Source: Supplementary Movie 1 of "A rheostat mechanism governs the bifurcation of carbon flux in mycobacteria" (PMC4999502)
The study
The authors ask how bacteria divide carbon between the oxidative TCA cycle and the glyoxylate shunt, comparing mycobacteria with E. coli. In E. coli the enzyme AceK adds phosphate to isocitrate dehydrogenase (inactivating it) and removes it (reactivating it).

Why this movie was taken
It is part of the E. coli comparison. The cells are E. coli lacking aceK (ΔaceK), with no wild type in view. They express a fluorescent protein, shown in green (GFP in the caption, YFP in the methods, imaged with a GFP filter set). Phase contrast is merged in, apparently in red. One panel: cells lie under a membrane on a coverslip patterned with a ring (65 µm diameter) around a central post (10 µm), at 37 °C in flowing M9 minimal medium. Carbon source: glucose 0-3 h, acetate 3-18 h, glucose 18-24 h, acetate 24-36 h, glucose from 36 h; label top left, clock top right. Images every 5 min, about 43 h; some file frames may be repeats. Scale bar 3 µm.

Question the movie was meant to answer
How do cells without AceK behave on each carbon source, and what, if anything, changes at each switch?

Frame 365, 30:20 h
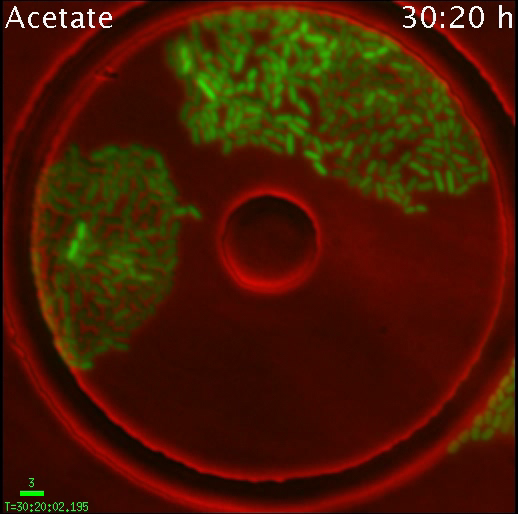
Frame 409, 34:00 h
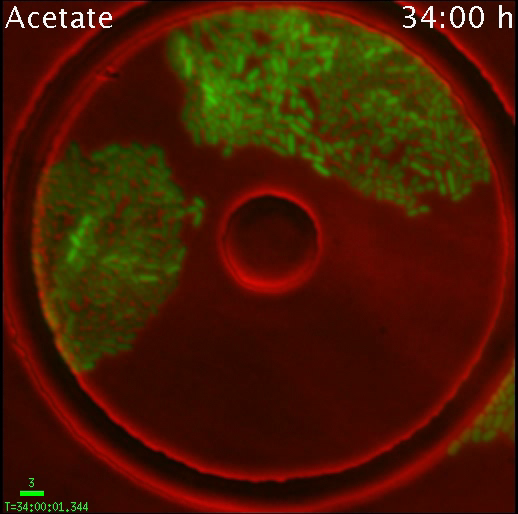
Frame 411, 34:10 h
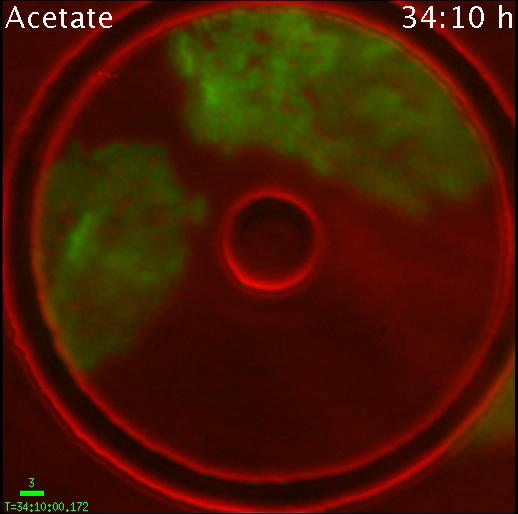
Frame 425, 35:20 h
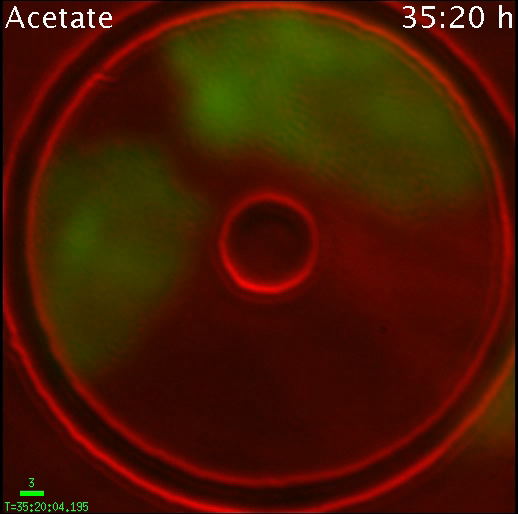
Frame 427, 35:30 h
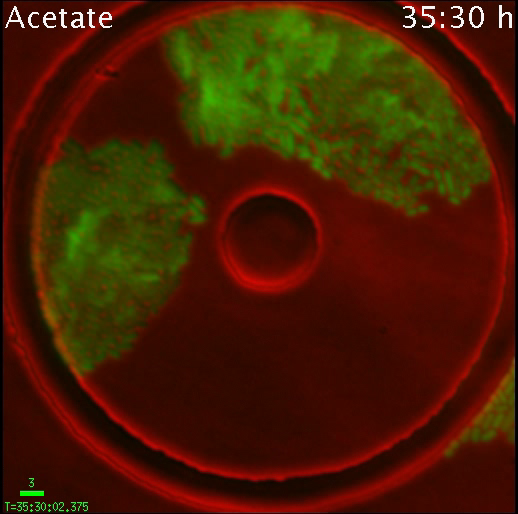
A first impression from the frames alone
Second acetate recovery is patchy, with crowded growing areas beside rods that hardly change. Seen: by 33:00-35:25 the part of the brightest group around a formerly long bright rod is densely packed with small cells. Nearby interior areas still hold larger separated rods with voids. An edge pair facing the post looks nearly unchanged from about 25:40 to 35:25, whereas the chain jutting from the separate group branches into a cluster by 34:00. Both are exposed edges near the post, so access to medium is unlikely to be the only cause. Inference: recovery may run in families (inherited enzyme levels) or spread locally (exchange of metabolites).

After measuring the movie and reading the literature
Uneven regrowth on acetate, not clearly in patches
About six hours after a second switch to acetate, bacteria lacking AceK start growing again at different times cell by cell (94 of 272 tracked cells had divided when 39% had barely lengthened), but the 'growing' and 'idle' areas gained cells equally, and a hint that sister cells behave alike rests on 31 pairs in one movie.

Two limits come first. There is one field, no wild type and no enzyme reporter, so no mechanism can be tested; and the sister result described below fails at the last time point.

After the second switch to acetate the ΔaceK cells stop for about six hours, then restart while the label still says acetate. The first reader saw growing patches beside idle ones and proposed families or local exchange. Uneven recovery is real; the contrast between areas mostly is not.

Frames were registered, deconvolved and segmented, avoiding defocused stretches. Patterns are nearly frozen to 30 h, then change at different rates. By 33.8 h, 94 of 272 tracked cells had divided, while 39% were undivided and under a tenth longer. The named examples hold: the edge pair facing the post stays two rods to 36.7 h, whereas the jutting chain lengthens about 1.6-fold and divides.

Yet the crowded patch goes from 20 to 32 cells and the open one from 20 to 33, and rods around the void visibly divide. The open area began with gaps and large rods. Edge distance and group make no difference.

Kinship against distance was tested. To 33.8 h, 27 of 31 sister pairs agreed in division, against 256 of 437 non-sister neighbours; neighbours matched for distance and length averaged 22 of 31 and matched the sisters in 3% of draws. Most agreement is two undivided sisters (21 pairs). Elongation agrees too (ICC 0.56), but falls to 0.32 without the two fastest pairs and 0.28 (p 0.07) under a stricter definition. At 35.4 h sisters no longer agree in division (ICC 0.07; 14 of 31 pairs split), though linking across the blurred gap is poor. Division also clusters faintly over one or two cell widths, which unseen relatives or local exchange could give. Family resemblance is thus a lead, not a finding.

Is it growth on acetate? Area grows 0.02 per hour at 31-34 h and 0.09 later, against 0.5-0.7 late in glucose, so full glucose had not arrived at 31 h. But labels and caption disagree by up to nearly five hours, and trace glucose is possible.

The paper calls AceK essential on acetate, shows OD to 15 h and omits the second acetate period from its figure; its supplement has nothing on this movie. Variable lags after this shift are known, and sister-correlated recovery, with lag unrelated to position, is known for lactose. What remains is a possible new case: slow, variable escape in this mutant. A wild-type field, an AceA reporter and a dye marking medium exchange would decide.

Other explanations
(1) Local spread by metabolite exchange, 15%. For: division is weakly clustered (Moran 0.108 within 20 px, p 0.005; control 0.005); 30-px tiles p 0.035-0.04; 50-px p 0.29 (division) and 0.02 (elongation); 80-px p >0.6. Length-matched non-sister neighbours agree a little in division (ICC 0.18, p 0.03). Against: no elongation agreement between non-sister neighbours (-0.05, n=437). Unseen relatives could give the same range: 85 end-to-end pairs not tracked as sisters agree in division (0.26, p 0.01) but not elongation (-0.18). Not excluded.
(2) Medium access or position, 5%: no edge or group effect; length-adjusted division rises slightly with local density (rho 0.17, p 0.006), the wrong sign for starvation inside. The correlation map hints at slower edges, but that index falls with density in the pre-recovery control too (-0.25).
(3) Focus, overlap or tracking error as the whole story, 10%: adds to the look after 35.5 h but not to sharp frames 373-409.
(4) Growth on leftover or mistimed glucose, 15-20% for the growth itself: labels change at 4.0, ~19.6, 23.2 and ~40.8 h, unlike the caption's 3, 18, 24 and 36 h. Area growth 0.021/h (31-34 h) and 0.09/h (35.6-40.6 h) against 0.53-0.67/h late in glucose phases argues against full glucose at 31 h; by the caption, growth after 36 h is in glucose.
(5) Suppressor mutants, 2%: onset is scattered in both groups.
(6) Cell-cycle stage: explains part of division (rho with length 0.35), not length-adjusted sister agreement.

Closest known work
Nearest: PMC3640066 (opened, passages). E. coli glucose to lactose, microfluidics: broad single-cell lags; sister recovery times correlated (r2 0.52, random pairs 0.008); absence of lag unrelated to position in the microcolony. Same pattern; differs in sugar and in having the lac switch. What is left as new here is only its possible occurrence in an aceK mutant on acetate, with a weaker sister result.
PMC4299493 (opened, passages): glucose to acetate and other gluconeogenic sources splits E. coli into growing and non-growing cells; no aceK mutant or sister analysis in passages read.
PMC7510564 (opened, passages): contrasts that with Basan 2020 (unimodal lags, most cells resume).
PMC4822139 (opened, passages): memory in growth resumption from stationary phase.
PMC8579308 (abstract only): alanine exchange shapes local growth in E. coli colonies, a precedent for rival 1.
Two searches for aceK mutants on acetate found no such recovery.

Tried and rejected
Image-correlation map: patchy, but biased by packing and neighbour motion (control). First segmentation: undercounted dense areas, no clustering found. Second: lost dim cells. Third, on deconvolved frames, used; elongation repeatability rho 0.85. The clustering test finds a positive control (brightness, Moran 0.40 within 20 px); the tile test has simulated power 0.8 for 20% v 50% patches, so weaker patches could be missed. Elongation clusters only below 12 px (0.22, p 0.0075), not within 20 px (-0.006). Brightness: no clear link (rho 0.11, p 0.065). First sister correlation 0.99 was inflated by scaling to all cells and replaced by ICC. Sisters at 35.4 h: no agreement. Cannot be run: wild-type control, replicate movie, enzyme reporter, medium-exchange marker. Not attempted: family trees across the blur at 23:20-24:45.

